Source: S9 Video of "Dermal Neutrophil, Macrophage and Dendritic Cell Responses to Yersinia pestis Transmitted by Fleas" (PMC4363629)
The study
The authors let rat fleas (Xenopsylla cheopis), uninfected or carrying the plague bacterium, feed on the ears of anaesthetised mice, then film immune cells in the living skin by confocal microscopy.

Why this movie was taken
It shows the uninfected bite condition, for comparison with unbitten ears and with bites of infected fleas. One uninfected flea fed on the ear of a CD11c-YFP mouse; feeding exposure was 10 min. YFP-positive cells (yellow) are called dendritic cells by the authors, who note that YFP also marks other mononuclear phagocytes and misses some dendritic cell subsets. Sytox Blue (blue, shown only at the start) stains nuclei of damaged cells and locates the bite. Red is not explained in this caption; no bacteria were given, and elsewhere the paper attributes red background to autofluorescence of hair and follicles. Single panel. Imaging began about 15 min after feeding; Z stacks every 2 min for 4 h, 20x objective. No scale bar visible.

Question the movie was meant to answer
How, if at all, do YFP-positive cells in the skin behave over 4 h around an uninfected flea bite?

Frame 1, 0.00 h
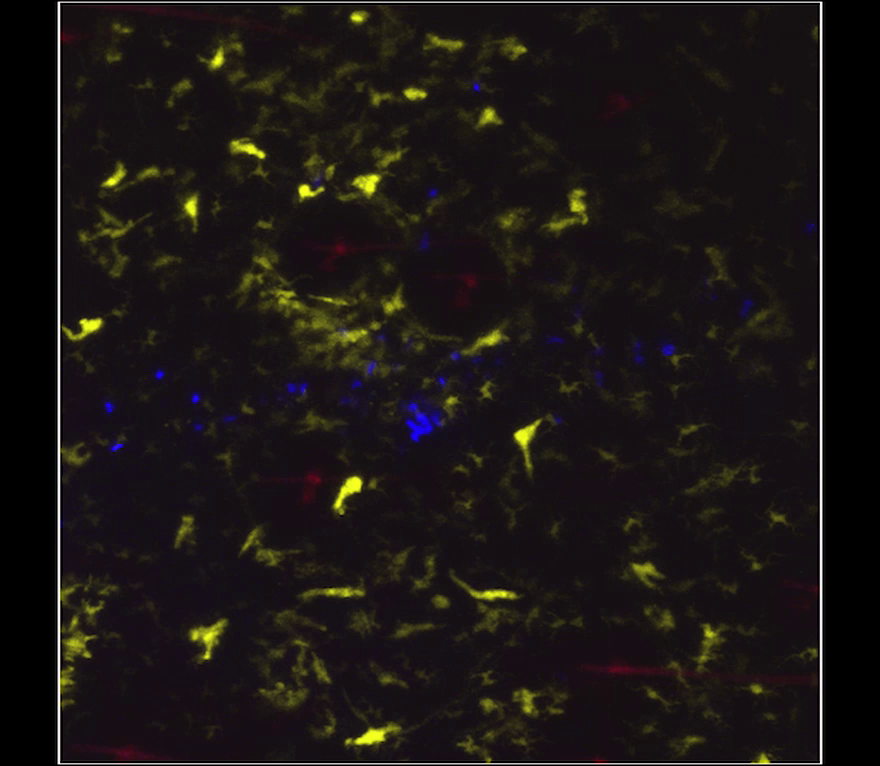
Mouse ear skin keeps a standing network of mononuclear phagocytes that sample tissue and, when damage or microbes are sensed, can move, take up material and in some cases carry antigen to lymph nodes. The CD11c-YFP reporter marks many of these cells, though not dendritic cells alone. A flea bite challenges the network in two ways: the mouthparts pierce skin and probe for a capillary, and saliva enters the dermis. With no *Yersinia pestis* present, the movie asks whether this wounding and saliva alone make YFP-positive cells gather, change shape or speed up.

About 15 min after feeding, the damage is small and local. Sytox Blue labels one dense cluster of nuclei, the probable puncture, where cells have lost membrane integrity; scattered labelled nuclei nearby could reflect probing or incidental damage. YFP-positive cells occupy the whole field without ringing that cluster. Some are bright and compact or elongated, probably dermal cells; others are dim, small and star-shaped, perhaps Langerhans cells in the epidermis. The denser patch beside the bite borders round, YFP-poor areas with autofluorescent centres, probably hair follicles, so it may be a resident perifollicular population rather than early recruitment. One frame cannot show motility.

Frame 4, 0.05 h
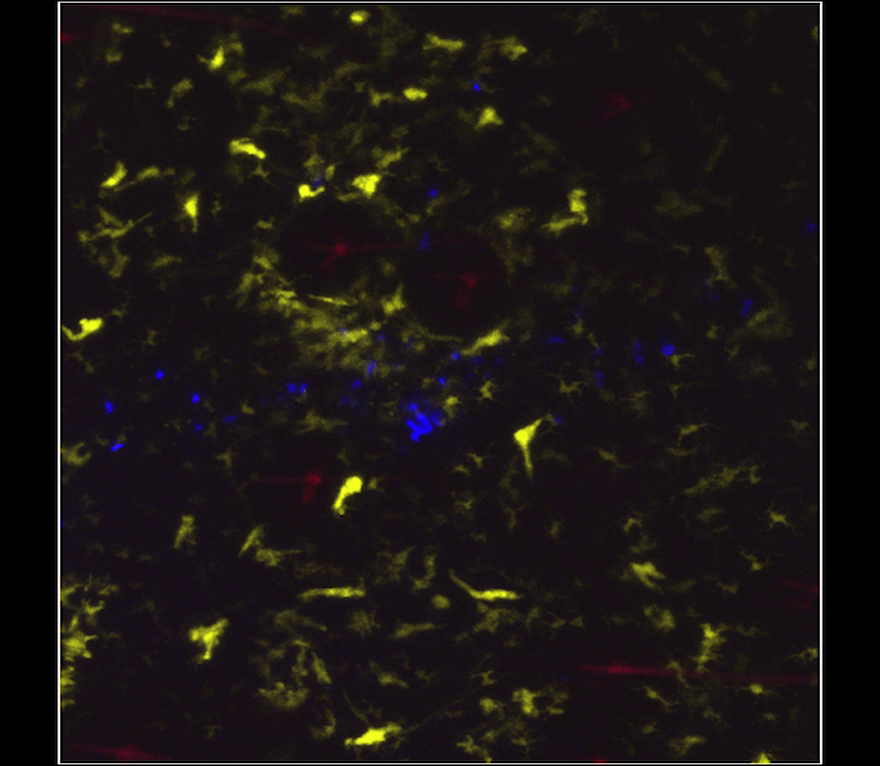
The YFP-positive network and the Sytox Blue map are shown here as a still picture, so this interval carries no information about behaviour. Bodies, processes and labelled nuclei are identical to the first view and no clock is displayed; arrest near the bite, anchoring or lack of recruitment cannot be read from it.

The picture is useful as a map of where damaged nuclei lie relative to YFP-positive cells. The question it sets up is which cells will move once time runs. In CD11c-YFP ear skin studied elsewhere, Langerhans cells were sessile, with dendrites that only occasionally moved, whereas dermal dendritic cells crawled at nearly 4 µm per minute at rest (PMC2583051). If the bright cells here are dermal dendritic cells in a resting state, they might be expected to travel about a body length within several minutes.

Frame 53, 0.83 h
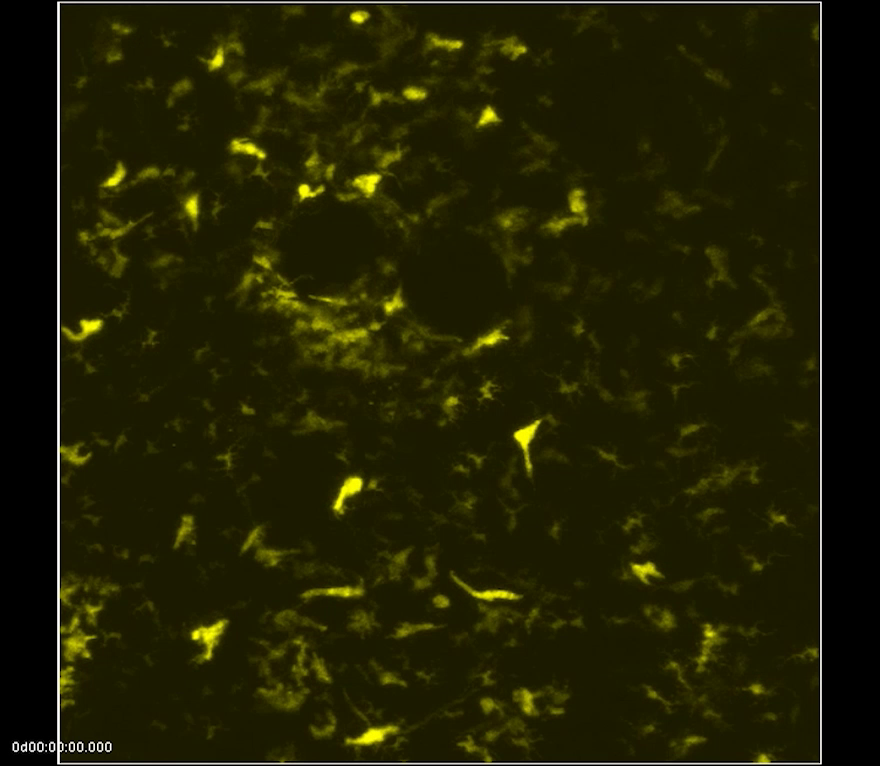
The YFP-positive network is only now at the true start of the recording, about 15 min after feeding, because the movie's own clock reads zero; the nominal 0.83 h has not elapsed. The cells still match the opening picture, so its Sytox Blue map can be carried over to this moment. The Sytox Blue signal is gone because that channel is no longer shown; the damaged cells have not recovered or been cleared.

What this gives is a baseline. The dim star-shaped cells, easier to see at this display setting, continue through the skin around the former Sytox cluster, one of them right at its margin, with no obvious ring of cells and no processes consistently aimed at it. In other tissues, resident macrophages can extend processes toward damaged cells within minutes; no such orientation stands out here, though YFP misses some phagocytes. The perifollicular patch was already present at time zero, which fits a resident population, but recruitment before imaging remains possible.

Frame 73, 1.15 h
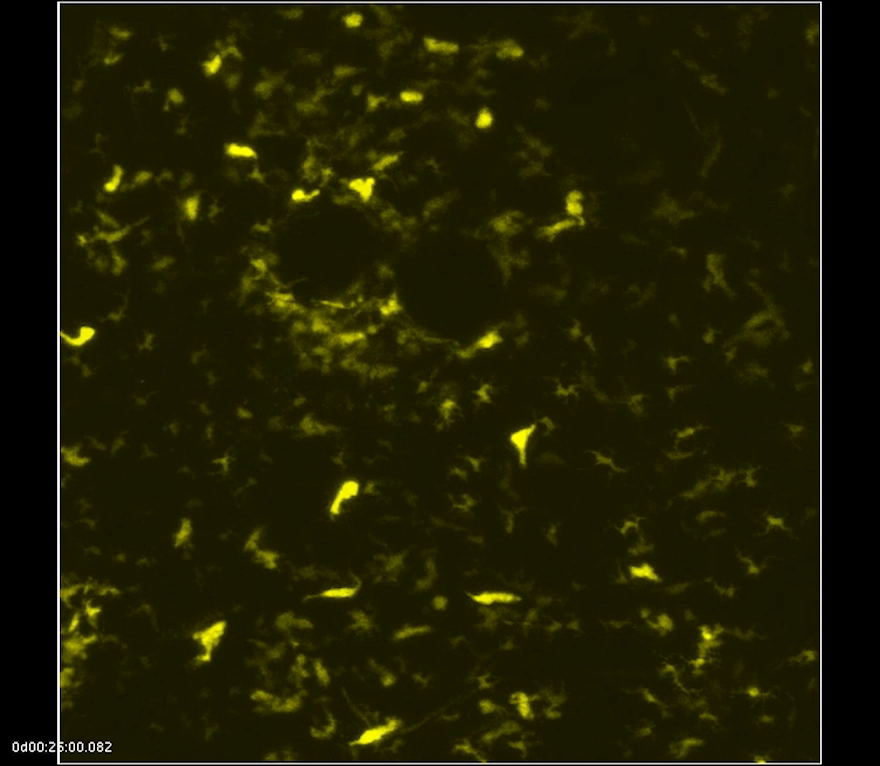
Over the first 25 min on the movie's clock, about 40 min after feeding, several bright YFP-positive cells, probably dermal, pull in their processes but do not travel. The triangular cell gradually shortens its tail, one elongated cell lower in the field loses its long oblique process about midway through and becomes a short spindle, and a three-cornered cell above the follicles rounds up. Their bodies hold station apart from a small shift shared with their neighbours, which is tissue drift.

Such retraction probably reflects actomyosin contraction with loosened adhesion. It could precede crawling or be ordinary probing, but anaesthesia, imaging stress or a slight focus change could also contribute. Because the cells doing it are scattered and their retractions share no direction, nothing ties it to the bite.

The star-shaped cells keep their positions and arbors, as anchored Langerhans cells would, and the perifollicular patch gains no obvious cells. So far, wounding plus saliva has produced no visible recruitment of YFP-positive cells.

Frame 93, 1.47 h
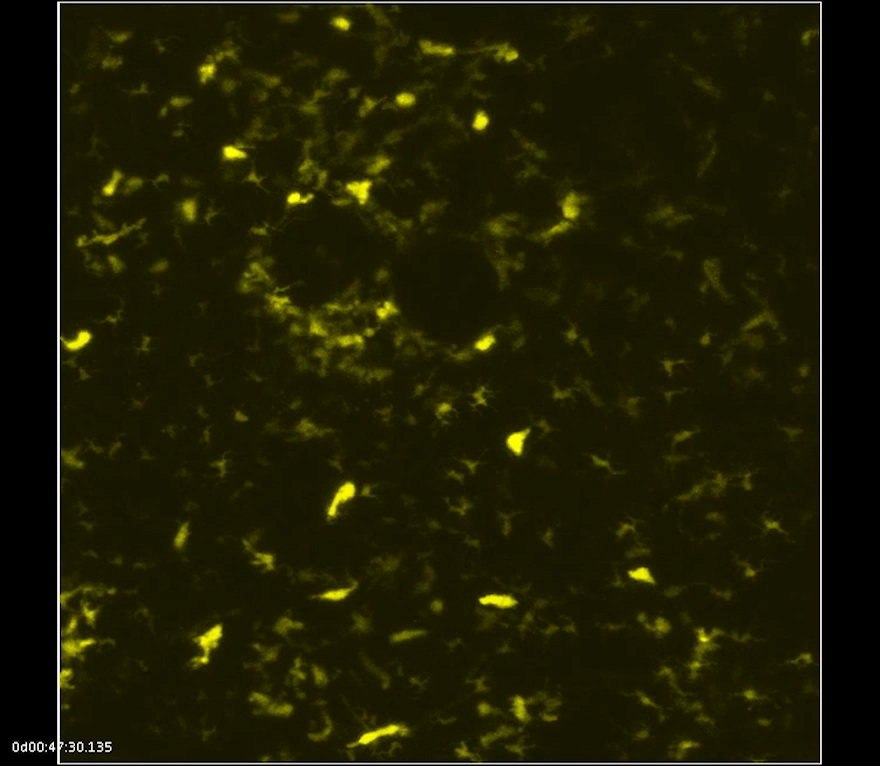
The bright, probably dermal YFP-positive cells go on withdrawing processes without crawling, and more of them now take part. The triangular cell gradually absorbs its remaining tail into a compact body. The cell at the lower edge of the field loses its long, thin extensions, a spindle above it becomes blunt, and the bright cell beside the lower follicle margin rounds up. Relative to their neighbours, their bodies stay in place; the whole tissue drifts slightly.

More than 20 min of retraction without travel makes preparation for crawling less likely, though not excluded. Adhesions probably weaken while actomyosin pulls the processes in. The affected cells lie both near and far from the bite, so a field-wide influence such as anaesthesia or imaging stress is at least as plausible as saliva or wounding. A small focal shift may hide some fine processes, since certain star-shaped cells look sharper.

Those star-shaped cells remain anchored, and the perifollicular patch gains no obvious cells: about an hour after feeding, there is still no visible recruitment.

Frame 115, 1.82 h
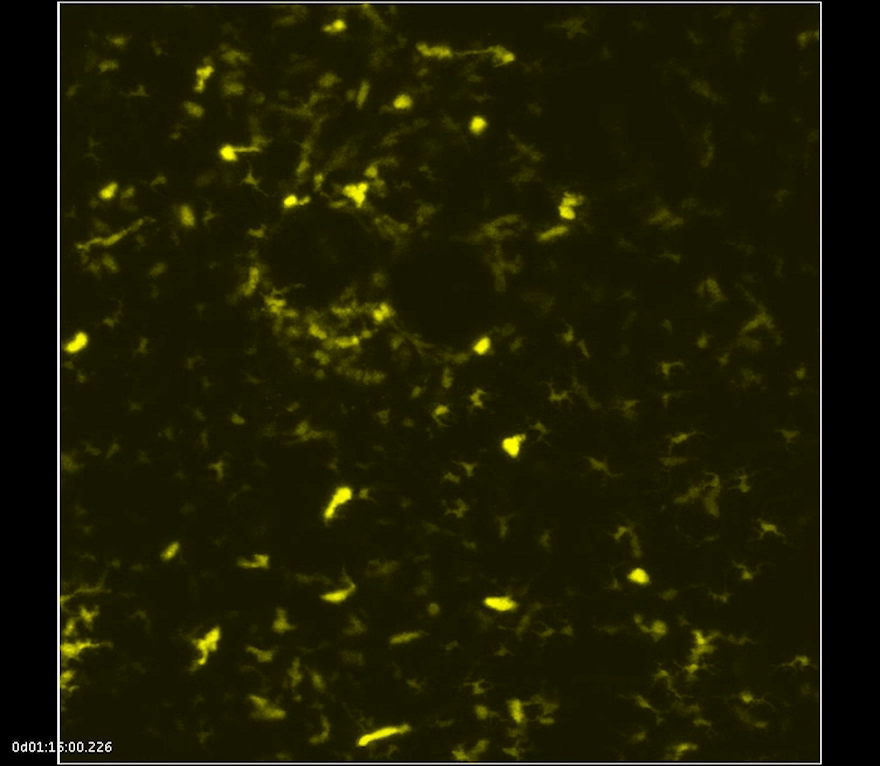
By 75 min on the movie's clock, about 1.5 h after feeding, the YFP-positive cells, probably dermal, have moved beyond simple retraction. The wedge-shaped cell above and to one side of the follicles gradually sends out a long, thin process as its body rounds, starting a little before 60 min, so it can still build protrusions, probably by actin or microtubule growth. This weakens my suggestion that anaesthesia or imaging stress was making cells withdraw everywhere, although others still shorten: the crescent-shaped cell at the field edge becomes compact, and a dim branched cell lower down loses its upper arm.

One dim spindle tilts, shortens and slides about half its own length away from the follicles, mostly in the second half of the interval and beyond the shared tissue drift. This is the first convincing displacement, but it is slow and isolated.

The star-shaped cells remain anchored and the perifollicular patch gains no obvious cells. The active cells share no direction, which fits local probing better than attraction to the bite.

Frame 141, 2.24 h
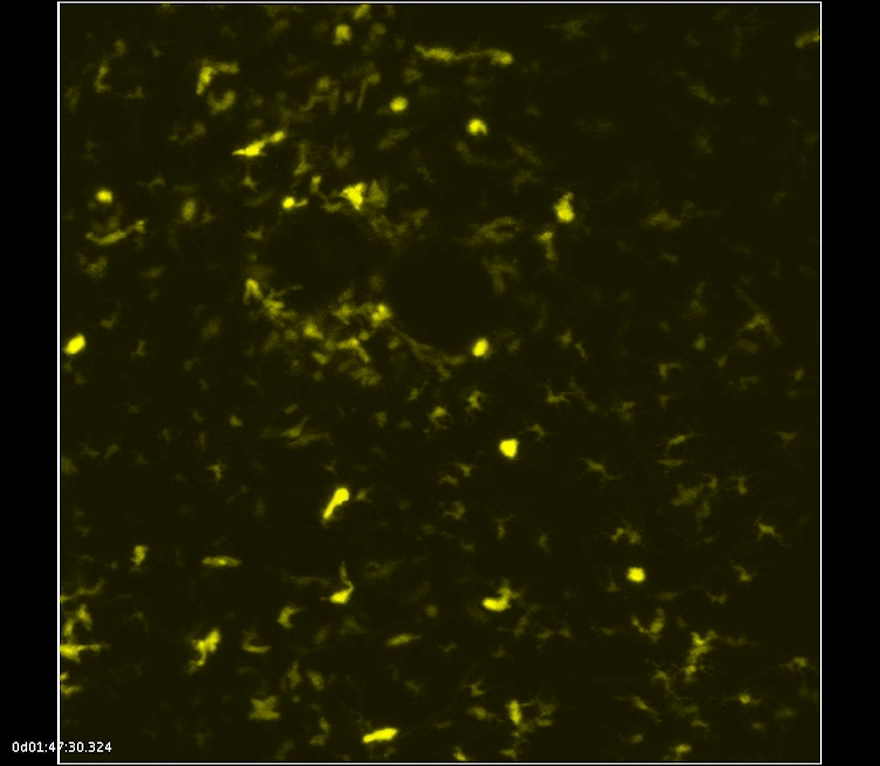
A minority of YFP-positive cells, probably dermal, now clearly crawl. The wedge-shaped cell puts its new process to use: after about 10 min its body starts flowing into that arm, and it advances roughly a body length while the tip extends further. That sequence, protrusion first and body second, fits an anchored leading process with actomyosin contraction pulling or squeezing the cell forward. Two dimmer cells lower in the field, the spindle that had begun to slide and the branched cell that had lost its upper arm, glide steadily for about a body length each, well beyond tissue drift. In the branched cell, losing an arm came before crawling, so retraction can lead to travel, though most bright cells that retracted have stayed put.

Other cells only remodel: the bright cell near the lower follicle keeps station, while two others lower down raise an arm.

The lower pair travel the opposite way from the wedge-shaped cell and away from the puncture, so no convergence on the bite appears. The star-shaped cells stay anchored, and the perifollicular patch rearranges without obviously gaining cells. By about 2 h after feeding, this looks like patrolling rather than recruitment.

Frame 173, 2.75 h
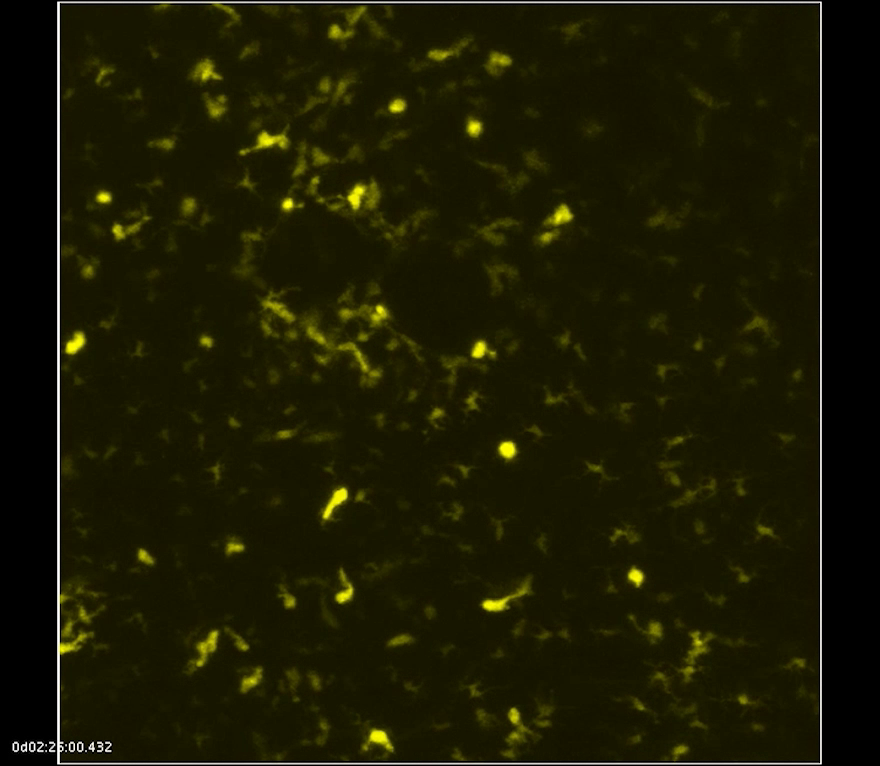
Between about 2 h and 2 h 40 min after feeding, the YFP-positive cells keep probing and shifting locally, and crawling does not build into directed migration: the two dim cells that had glided lower in the field both stop, and one rounds up and edges part of the way back. Movement here therefore comes in bouts, as in a search without a sustained cue.

The wedge-shaped cell carries its body slightly further along the leading arm but drags a persistent tail. Late on it throws out a very thin process, then draws most of it back, as if the new tip failed to gain lasting adhesion. That is my inference: neither adhesion nor matrix is labelled.

At the follicle margin, a hook-shaped cell gradually withdraws its outer arm and shifts its mass toward the perifollicular patch, where an elongated cell extends away from the follicle. So the patch remodels from within, without clear net gain. Lower in the field, another dim branched cell becomes compact and glides about a body length, mainly in the second half, while a stationary cell beyond it stretches its arm out longer than its body.

The round bright cells and anchored star-shaped cells stay put. With no shared direction, the evidence still favours scattered local surveillance over recruitment to the bite.

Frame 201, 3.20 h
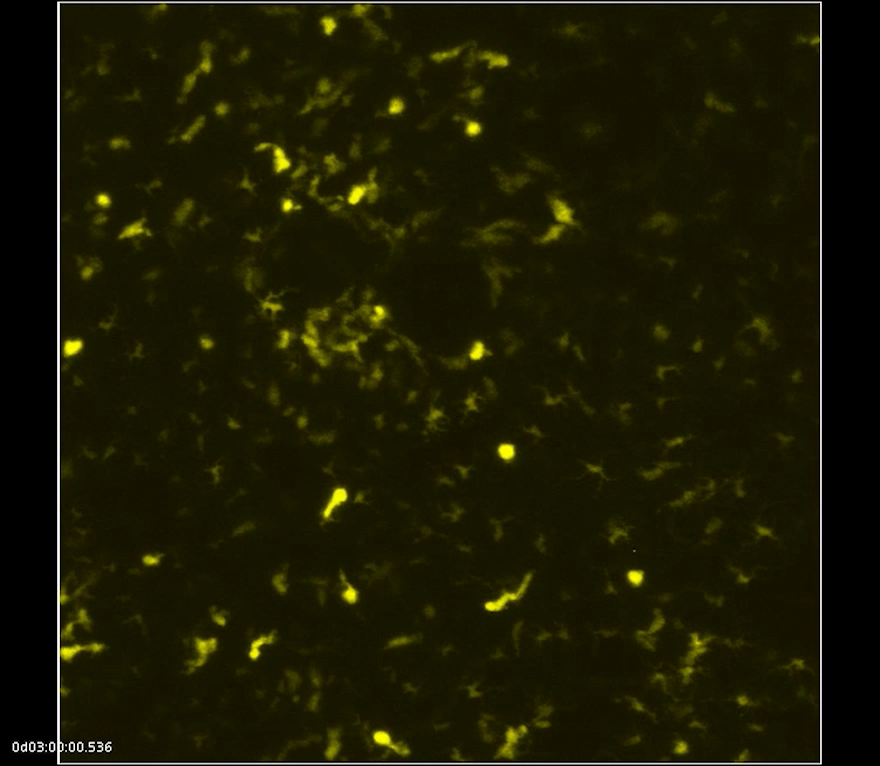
Around 2 h 40 min to 3 h 15 min after feeding, YFP-positive cells rearrange the perifollicular patch from within. An elongated cell at its outer edge slides inward and shortens, mostly in one step about 10 to 17 min into the interval, and the patch tightens into an irregular loop. A branched, star-shaped cell is left exposed at the old edge; it probably lay there all along. Because the patch adjoins the bite, local damage could influence this compaction, but its members were already nearby, so it is redistribution rather than clear recruitment.

Above the follicles, the wedge-shaped cell changes course by about a right angle: after its thin forward process failed, it pushes a new front toward the follicle margin, then its body flows in behind, leaving the old arm as a curved tail. It can thus choose a new leading edge without first rounding up. Meanwhile, a dim cell farther out elongates and glides away from the follicles, separating from a small round neighbour, more likely overlapping cells parting than division. Lower in the field, the formerly branched crawler keeps going, another body length or so.

The round bright cells and most star-shaped cells stay put, so scattered surveillance still fits best.

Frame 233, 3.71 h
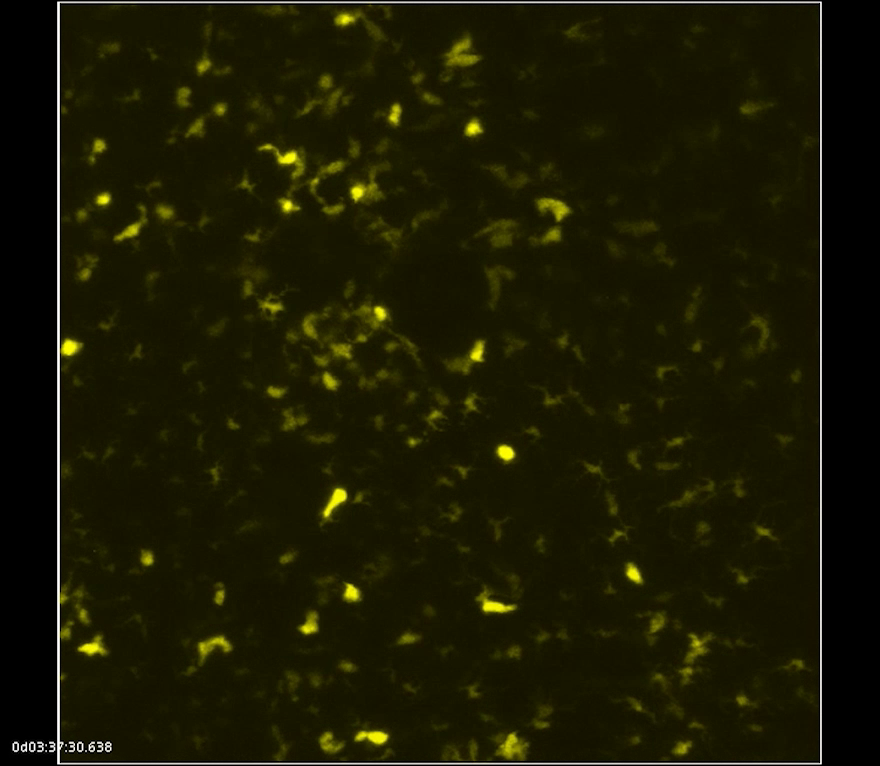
Around 3 h 15 min to 3 h 50 min after feeding, a small YFP-positive body enters the damage site, the first to do so visibly. Dim material emerges beside the star-shaped cell at the margin of the former Sytox cluster, stretches into the cluster, then separates from that neighbour and lies among the damaged nuclei by the end. It could be a small cell that had lain beneath the star-shaped one or a detached piece of its dendrite; probing or clearing debris is a plausible purpose, but no uptake is shown.

YFP-positive cells also begin to leave the perifollicular patch, so its tightening was not a lasting gathering. Two cells at its lower edge glide away from the follicle, one at a steady pace for two to three body lengths and the other more slowly, and a dimmer cell ahead of them shifts the same way. All three end somewhat nearer the puncture without reaching it. A weak local cue or a shared tissue path is possible, but independent wandering could look the same.

Elsewhere, the persistent lower crawler covers about two body lengths with a pause midway, while a cell farther along draws in its long arm and later re-extends a front. The club-shaped cell and most star-shaped cells remain anchored: one small arrival, not a gathering.

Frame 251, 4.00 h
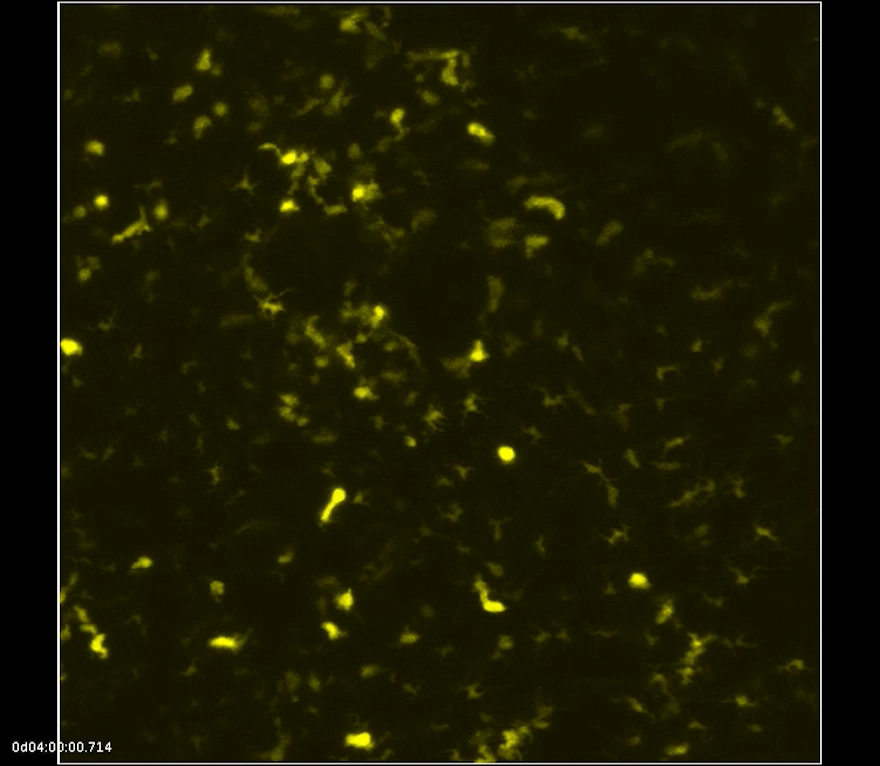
Around 3 h 50 min to 4 h 15 min after feeding, as the recording reaches 4 h, the small YFP-positive body stays inside the former Sytox cluster, rounds up and brightens. Lasting residence argues against a passing dendrite tip, but its identity remains unknown, and brightening could mean compaction or a shift in depth rather than more reporter.

The perifollicular patch loosens and its loop opens into irregular strands. Of the two cells that had left it, one turns and glides steadily along the lower edge, ending within a few body lengths of the puncture, while the other draws beside a neighbour. Their differing paths favour wandering, although one approach cannot be dismissed.

Lower in the field, a curved cell gradually absorbs its trailing arm and straightens into a spindle, and the persistent crawler draws closer to a compact neighbour. At the lower edge, a dim cell that had arrived separately becomes bridged to the bright one, then the two compact into one outline; contact or overlap is likely, and fusion cannot be inferred. Above the follicles, a compact cell throws out a long arm and a rounded one lengthens, so compact cells can still move their edges.

The club-shaped, triangular and most star-shaped cells remain anchored. Over 4 h, wounding and saliva drew no ring or crowd to the bite, only one small late arrival; YFP-negative responders would be missed.

